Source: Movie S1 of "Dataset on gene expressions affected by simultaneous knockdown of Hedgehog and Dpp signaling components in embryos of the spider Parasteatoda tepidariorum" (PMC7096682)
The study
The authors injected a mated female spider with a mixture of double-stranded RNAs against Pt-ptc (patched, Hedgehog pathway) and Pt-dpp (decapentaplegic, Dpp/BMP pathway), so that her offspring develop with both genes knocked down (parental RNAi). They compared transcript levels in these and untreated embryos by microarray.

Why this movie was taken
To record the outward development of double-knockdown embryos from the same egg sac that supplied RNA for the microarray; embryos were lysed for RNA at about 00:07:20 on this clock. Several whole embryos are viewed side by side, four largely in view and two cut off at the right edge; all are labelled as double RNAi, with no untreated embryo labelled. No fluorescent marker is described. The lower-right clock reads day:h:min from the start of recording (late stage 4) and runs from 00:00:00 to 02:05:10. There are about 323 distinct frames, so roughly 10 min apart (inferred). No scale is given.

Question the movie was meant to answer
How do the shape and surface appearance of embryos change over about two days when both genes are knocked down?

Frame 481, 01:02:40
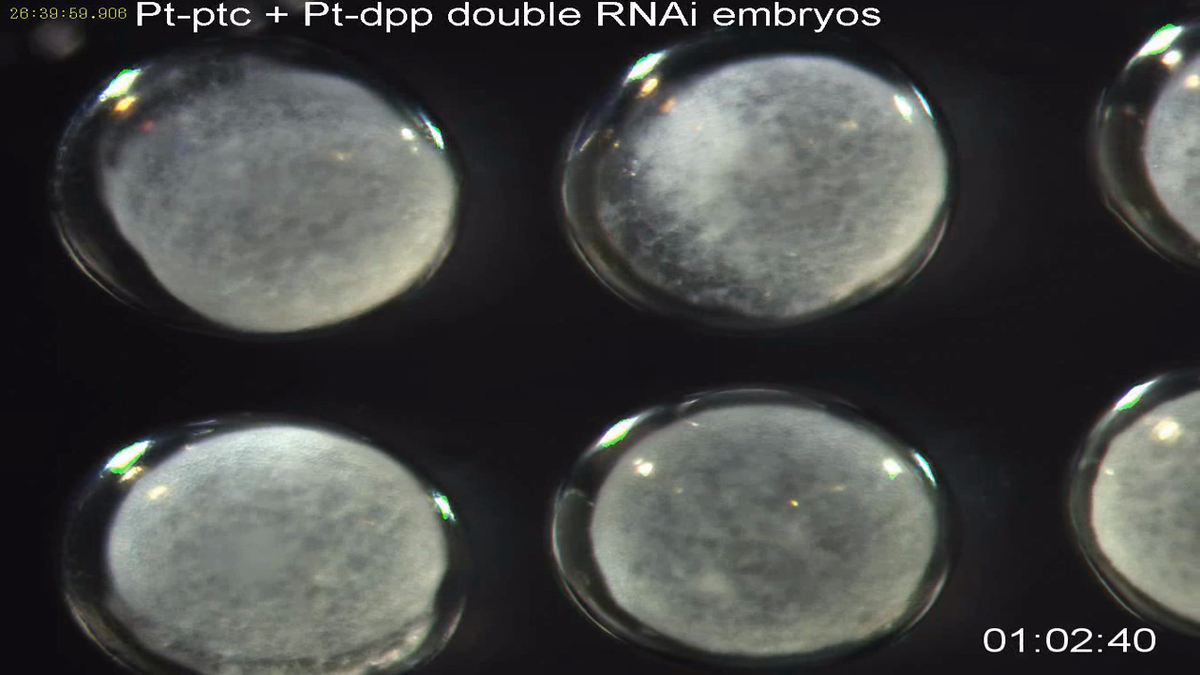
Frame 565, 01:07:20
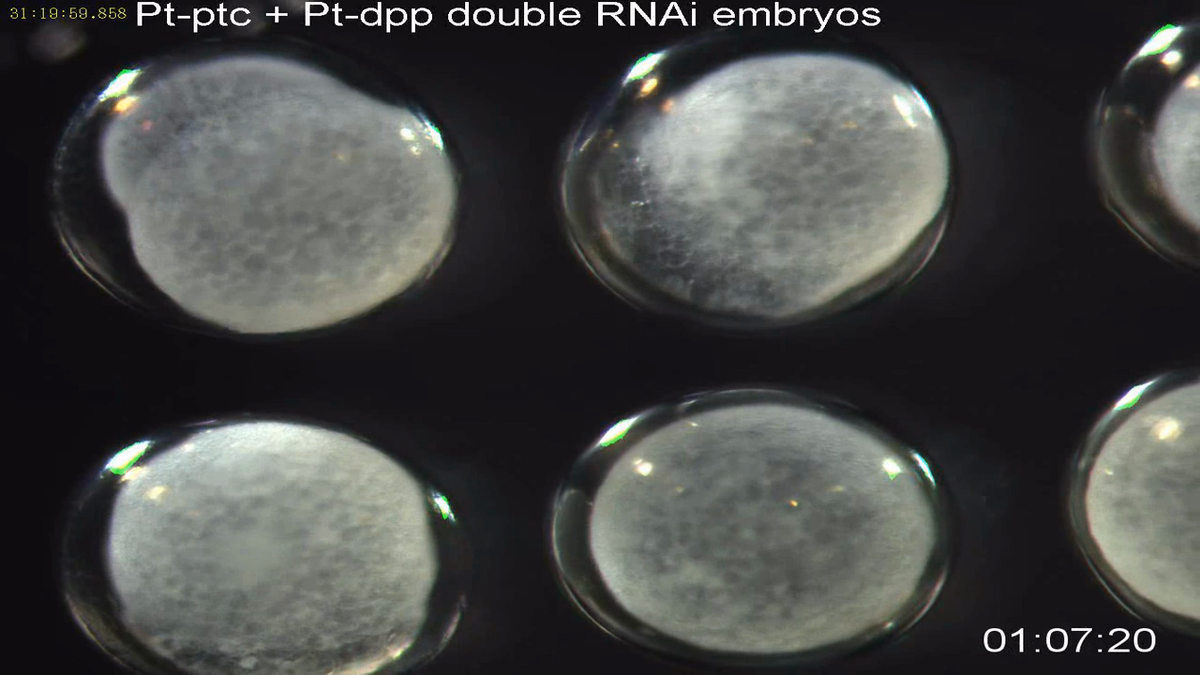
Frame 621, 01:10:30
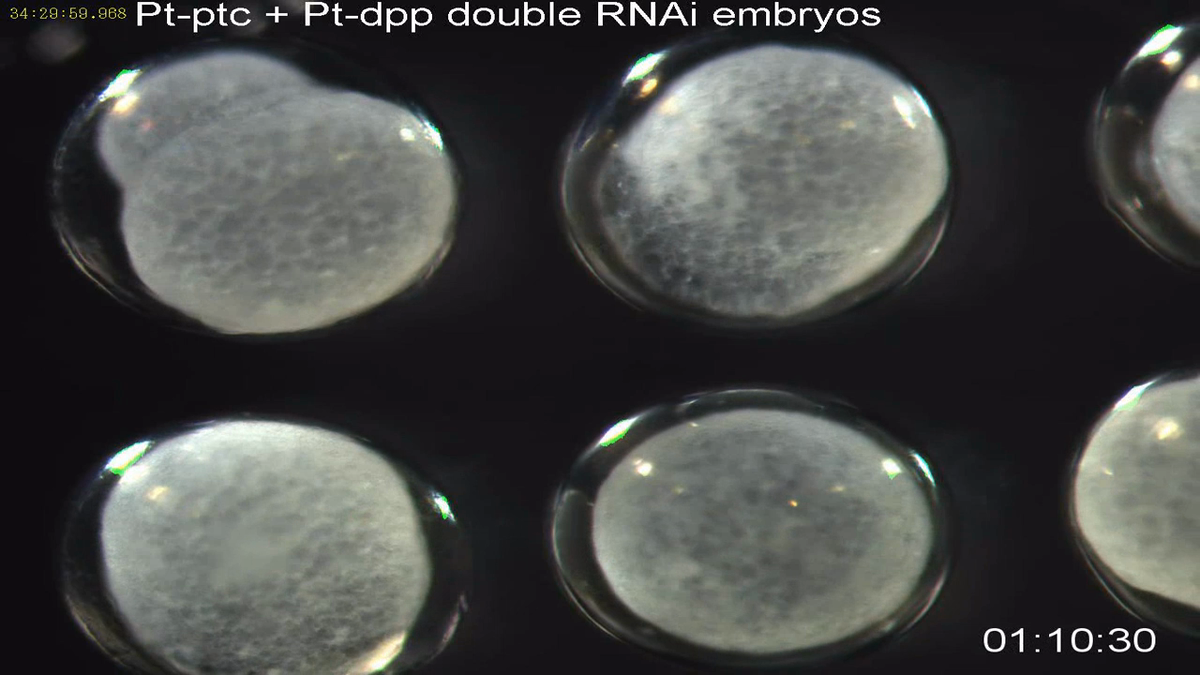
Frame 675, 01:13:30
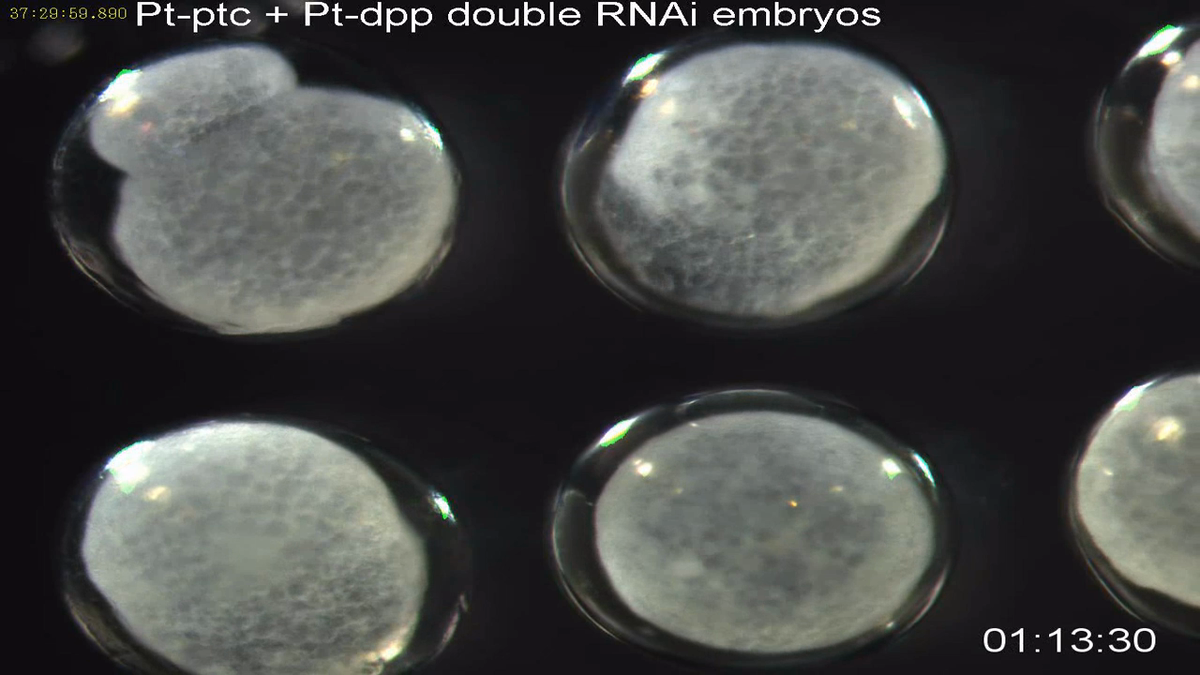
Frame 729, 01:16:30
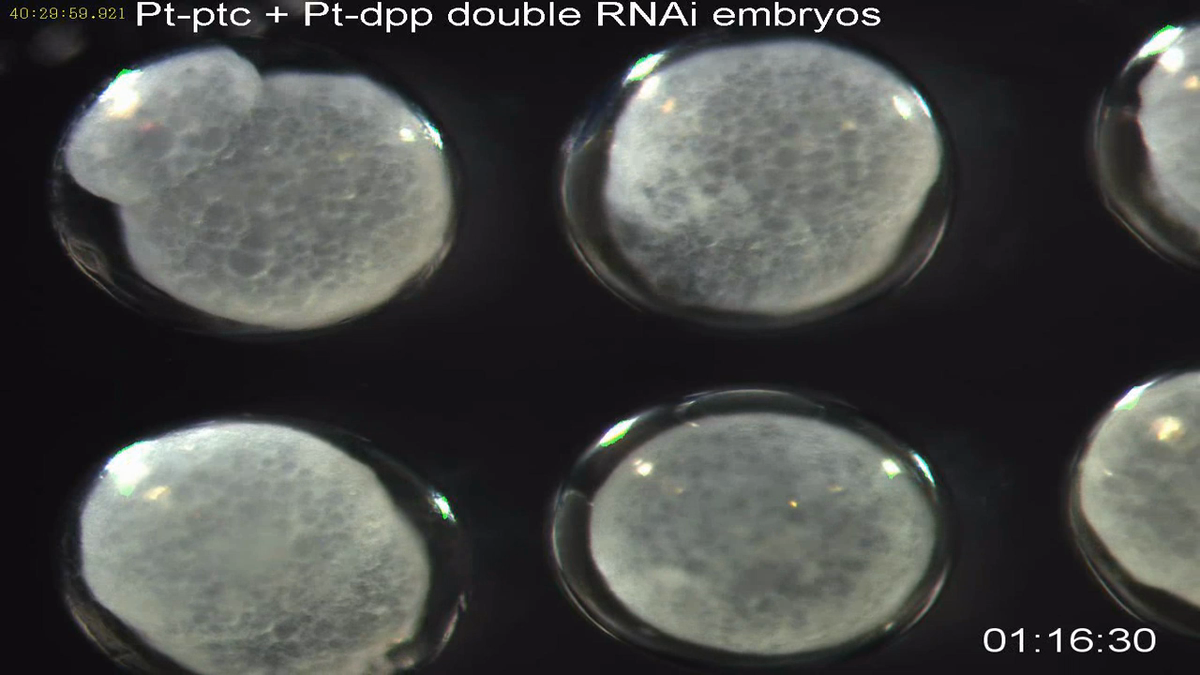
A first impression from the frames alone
The embryo is pinched into two yolk-filled lobes by a smoothly deepening furrow. Seen: a flattened flank becomes a notch, a second dip forms on the opposite flank, the two join as a curved furrow, and the smaller lobe gains an overhanging shoulder by 01:13:30. It takes hours, with no snap. Established: without the dorsal signal, spider embryos can stay radially symmetric and overgrow the yolk or draw out into a tube (PMC5574703). Inference: a closed ring of embryonic sheet, perhaps at or near the advancing rim, constricts the yolk. A one-sided buckle or fold of the sheet is also possible because the far side is hidden.

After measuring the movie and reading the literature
One spider embryo briefly develops a partial waist
In one of four clearly visible spider embryos lacking two patterning signals, a groove slowly formed near the last uncovered yolk, partly divided the embryo into a small and a large lobe, and then flattened out again within hours.

Whether this groove is a closed contractile ring cannot be tested here: the far side is hidden, no force or cytoskeleton was recorded, and there is no untreated embryo. What can be said concerns 1 of 4 largely visible embryos; the other 3 do not form a two-sided waist.

In that embryo the groove is real. Its left flank flattens around frames 481-509; the left notch grows slowly from about 541, the right one from about 589, and both deepen steeply to 28 and 22 px at frame 685. The crease crosses the near face. The neck narrows from 229 to 192 px, yet never becomes more than about 10% narrower than the small lobe. The first reader's window ended near the peak. Afterwards the notches shrink to 6-7 px and the neck re-widens to 221 px, so this is a partial, reversible waist and not the splitting of an embryo. Drift of the egg envelope is about 2-3 px.

Biologically, the position is the best clue. The lobe forms where coarse dark yolk was still exposed. That zone more than triples in brightness, from 49 to 160, while the body hardly changes, and the brightening starts before the notches deepen. I infer that cells are covering the last yolk and that the sheet narrows near its rim. By eye the crease lies on the body side of the dark band, but my attempt to track it automatically was unreliable.

Several results count against a squeezing ring. The lobe loses projected area while the neck narrows and the body gains it. The neck re-opens. After the peak, body and lobe textures move in opposite directions, and the left notch precedes the right. Turning or folding of the sheet is therefore a serious alternative, and I put rim-associated narrowing at only about one half.

The source paper's full text reports failed axes and missing extra-embryonic tissue without mentioning the furrow, and its one figure shows gene staining. The nearest work I opened, PMC5574703, reports radially symmetric Pt-ptc RNAi embryos that overgrow the yolk and start an anterior tube, and a Pt-Ets4 RNAi tube that folds back. What remains new is only the description of a broad yolk lobe with a reversing waist in one double-knockdown embryo. The laboratory's two earlier papers could not be found in the collection, so an existing picture of it is possible.

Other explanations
1. Fold, buckle or turning of the sheet as the body rounds up in the envelope. For: in frames 687-765 body texture moves right about 3-7 px per 20 min while lobe texture moves left about 1.5-3.5 px; the lobe edge later appears to lie over the body; the left notch starts earlier than the right, which suits a one-sided start. Against: two notches of similar final depth and a narrower neck. The matcher recovered an imposed shift exactly but failed at frame 651 and was sparse at 615-633 and 705-723, so the deepening phase itself is not resolved. Likelihood about 0.33.

2. Outgrowth of an abortive tube, with the furrow its base. For: tubes are published after Pt-Ets4 and Pt-ptc RNAi, one of which (Pt-Ets4) folded back onto the yolk. Against: the lobe is about 210 px wide, shrinks slightly in projected area while the neck narrows, and is absorbed. Likelihood about 0.12.

3. Damage, leakage or squeezing by the envelope. Against: smooth outline, no yolk seen escaping here; the lower-left embryo, in contrast, has debris at its edge. Likelihood about 0.04.

4. Drift, focus or segmentation artefact. Against: notches of 23-29 px visible by eye, similar at two thresholds; envelope drift of about 2-3 px. Likelihood below 0.01.

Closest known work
NEAREST, opened by passages: PMC5574703 (its videos could not be viewed). Pt-ptc RNAi embryos stay radially symmetric, overgrow the yolk and begin an anterior tube from 48 h of its video. Pt-Ets4 RNAi embryos, called rather similar to Pt-dpp RNAi, overgrow the yolk or form a posterior tube; one tube folded back onto the yolk and the embryo recovered. Same: spider, failed symmetry breaking, late overgrowth or outgrowth at one pole. Different: single knockdowns and a tube. LEFT AS NEW: only the description, in 1 of 4 embryos, of a broad yolk lobe with a measured waist that reverses; its absence from that paper's video is untested.

PMC9574639 (passages): says it is unknown whether the large yolk-side cells are pushed away, eliminated or overgrown by the dorsal field. Relevant to the coarse-yolk end; no furrow in the passages read.

PMC11206446 (passages): msx1 knockdown embryos stay fan-shaped; no waist in the passages read.

PMC7128009 (passages returned) and PMC7128004: no comparable furrow in the passages read.

PMC7645651 (abstract only, a check, not opened): a beetle sheet under stress closes round the egg; mechanical analogue only.

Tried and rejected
Whole-outline solidity and concavity were dominated by glints and ragged dark margins and were replaced by flank-restricted notch depths. The same flank measure on other embryos failed for the upper-middle embryo (ragged margin) and both cropped embryos (crop edge counted), and was unstable in the lower-left one. The lower-middle embryo rose from 2 to at most 16 px at one threshold but 7 px at the other, so comparison between embryos rests on viewing. First patch tracking hit its search limit; the repeat with a known-shift check failed or was sparse in fast intervals. Crease-position tracking along one line was unreliable. Searches for constricted, two-lobed or dumbbell-shaped spider embryos and a contractile rim returned no report of this furrow; the keyword search is shallow.

